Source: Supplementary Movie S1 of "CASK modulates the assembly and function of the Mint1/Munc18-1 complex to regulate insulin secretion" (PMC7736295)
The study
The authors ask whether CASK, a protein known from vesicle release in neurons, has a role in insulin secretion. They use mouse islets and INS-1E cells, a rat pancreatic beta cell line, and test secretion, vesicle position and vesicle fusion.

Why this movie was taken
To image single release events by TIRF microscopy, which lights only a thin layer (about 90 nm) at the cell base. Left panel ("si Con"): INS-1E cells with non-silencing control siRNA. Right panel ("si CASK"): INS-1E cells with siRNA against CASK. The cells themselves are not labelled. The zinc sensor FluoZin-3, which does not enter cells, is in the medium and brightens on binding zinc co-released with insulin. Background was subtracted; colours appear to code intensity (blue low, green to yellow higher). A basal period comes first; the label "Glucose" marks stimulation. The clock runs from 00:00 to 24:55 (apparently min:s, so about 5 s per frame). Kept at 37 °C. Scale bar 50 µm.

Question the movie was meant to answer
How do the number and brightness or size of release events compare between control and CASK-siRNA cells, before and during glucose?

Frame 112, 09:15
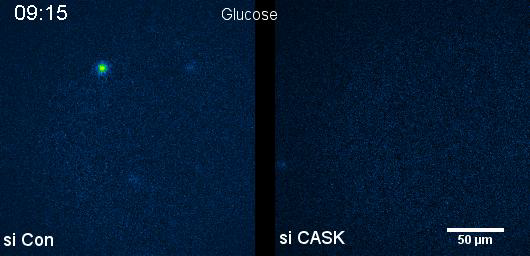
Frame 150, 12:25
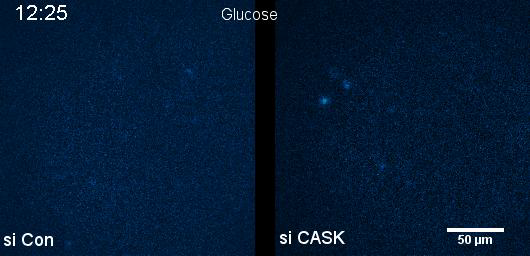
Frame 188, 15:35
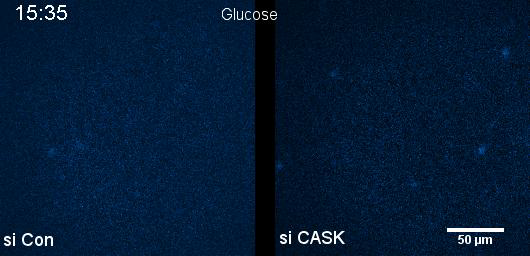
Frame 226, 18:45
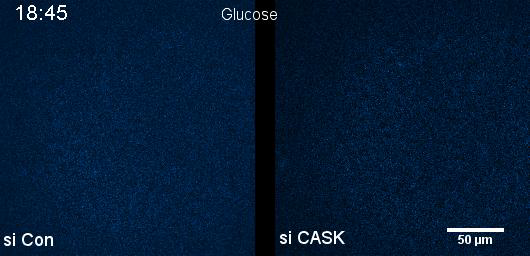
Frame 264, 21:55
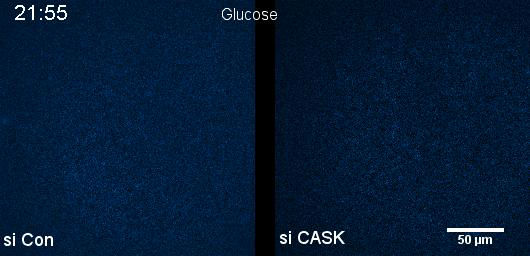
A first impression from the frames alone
Release hot spots last 8 to 15 minutes without CASK. Seen in the sampled frames: the lower site fires at 08:30, 09:55, 18:30 and 19:10, with a faint trace at 24:10, within about 6 µm. One upper-left site fires at 09:55, 10:40, 12:25, 14:10 and 18:30; a neighbour fires at 13:30, 15:35, 19:10, 19:55 and 22:45, each within a few micrometres. Inference: whatever marks a preferred release place is stable for many minutes and does not require normal CASK levels. This separates site choice, which is intact, from prompt or strong release, which is impaired. It is interesting because CASK is expected to be a scaffold.

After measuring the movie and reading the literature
Insulin release sites persist after CASK knockdown
In one field of insulin-secreting cells given siRNA against the scaffold protein CASK, zinc flashes kept returning to the same few-micrometre places for about 10 to 15 minutes, as also happened in the one control field; whether the cells at those places had really lost CASK was not tested.

What cannot be tested comes first. There is one si CASK field and one control field, no second movie, no cell outlines and no CASK stain. The claim is therefore about places in one field, not about cells proven to lack CASK.

Insulin granules carry zinc, so each flash marks a granule emptying. The first reader saw flashes return to the same places in the knockdown field, and they do. Site A gives 32 events over 15.4 min, its neighbour 23 over 15.3 min, the lower site 24 over 12.7 min. The last faint trace it listed, at 24:10, is below my threshold. Across the field, 23 reused places hold 65% of 259 events, and 19 of 23 last at least 8 min.

Is that more than active cells would give? Mostly. Shaking each event within 4.4 µm never put more than 47% of events into such places, nor made more than 5 places with 8 or more events; the field has 9. But the plain number of reused places, 23, is within what shaking gives (up to 24), so weakly used places prove little. The places are dark before glucose and between flashes, so they are not particles. Activity at a place is also limited in time: spans are shorter than time-shuffled ones.

The control field behaves alike, with 29 places holding 47% of 390 events. Reuse is higher in the knockdown field, also after matching brightness (0.65 against 0.40), but parts of the two fields overlap. It may be chance between dishes. It does mean 'site choice intact' goes too far.

The figure adds a second window and a warning. The CASK 'KCl' projection in Fig. 1f matches the movie's si CASK 'Glucose' record, 25 of 25 spots; the control movie matches control 'Glucose', 35 of 40. The labels disagree, perhaps through swapped panels. The other CASK projection is a different window, and 15 of 25 places recur there, with at most 8 by chance.

Beta-cell hot spots are known, and some are known to persist. What is left as new is seeing them in INS-1E cells given CASK siRNA. Liprin-α1, which places fusion, is reported not to bind CASK, so independence is plausible. But knockdown is partial, and the active cells may be the least depleted. I found no site analysis in the source text read, Fig. 1f or supplement, and none under CASK knockdown in ten searches. The next test is a CASK stain of the same cells after imaging.

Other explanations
1. Active places belong to poorly depleted cells. For: partial knockdown; about 200 cells per field by the legend but only 23 reused places. Against: the field has fewer events and dimmer ones (median 18 v 24 SD). Cannot be tested. 0.35.
2. Access geometry: dye and thin light reach only some patches. For: no cell labels, elongated site A. Against: single events occur elsewhere. Cannot be tested. 0.2 as main cause, in both fields.
3. Few active cells with no preference inside them. For: number of sites with 4 or more events is within the 5-px null range (23, max 24). Against: heavy sites 9 v max 5, event fraction 0.65 v max 0.47, pairs 686 v max 216. 0.1.
4. Fixed or blinking particles, repeated frames. For: running-average subtraction hides constant light. Against: silent before glucose, dark between events, variable shape and brightness. 0.02.
5. Knockdown raises reuse of sites. For: brightness-matched revisits 0.65 (0.59-0.72) v 0.40 (0.34-0.47); onset-aligned 0.68 v 0.40; 0.68 v 0.46 without the top three sites of each field. Against: 1 field each; quadrants overlap (si CASK 0.45-0.81, control 0.41-0.59). 0.2.

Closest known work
Nearest, opened: PMC8635970. FluoZin-3 TIRF in mouse islets; clusters are 3 or more events within 1.44 µm; over half cease near the end of first phase, the rest persist; without microtubules many continue to the record's end. Same: assay and repeated release at places. Differs: islets on matrix, microtubule drugs, no CASK. Left as new: lasting repeated places in INS-1E cells given CASK siRNA, followed for 20 min, with recurrence in a second window.
PMC10250740 (opened): hot spots as secreting adhesions (ELKS, LL5β, liprins, KANK1); no passage on CASK.
PMC12393827 (opened): liprin-α1 knockdown impairs localisation of fusion; liprin-α2 not α1 binds CASK. Another scaffold, opposite outcome.
PMC8918791 (opened): active-zone and LL5β/KANK1 complexes in INS-1E; abstract: LL5β depletion perturbs clustering.
PMC12803835 (opened; search words not found): abstract says KANK1 knockdown disrupts liprin-α1 localisation.
PMC4079948 (abstract only): fusion targeted to vasculature.
PMC7736295 (source, opened).
From memory only: a 2015 paper on fusion hotspots in endocrine cells, not found by search.

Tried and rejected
Fixed particle, drift, single long events: rejected. First draft said no si CASK basal event exceeded 10 SD: corrected, there is one at 10.1 SD, away from any hot site. Counting sites with 4 or more events as proof by itself: rejected, as it lies within the tight jitter null. Chain-linked control cluster of 61 events: not used as one site. Brightness and onset as the cause of the reuse difference: matched tests keep the difference, but one field each prevents assigning it to CASK. Figure spots were digitised by eye after seeing the movie, a possible bias. Control text-edge detections were excluded. Replicate, CASK stain and cell outline tests could not be run.

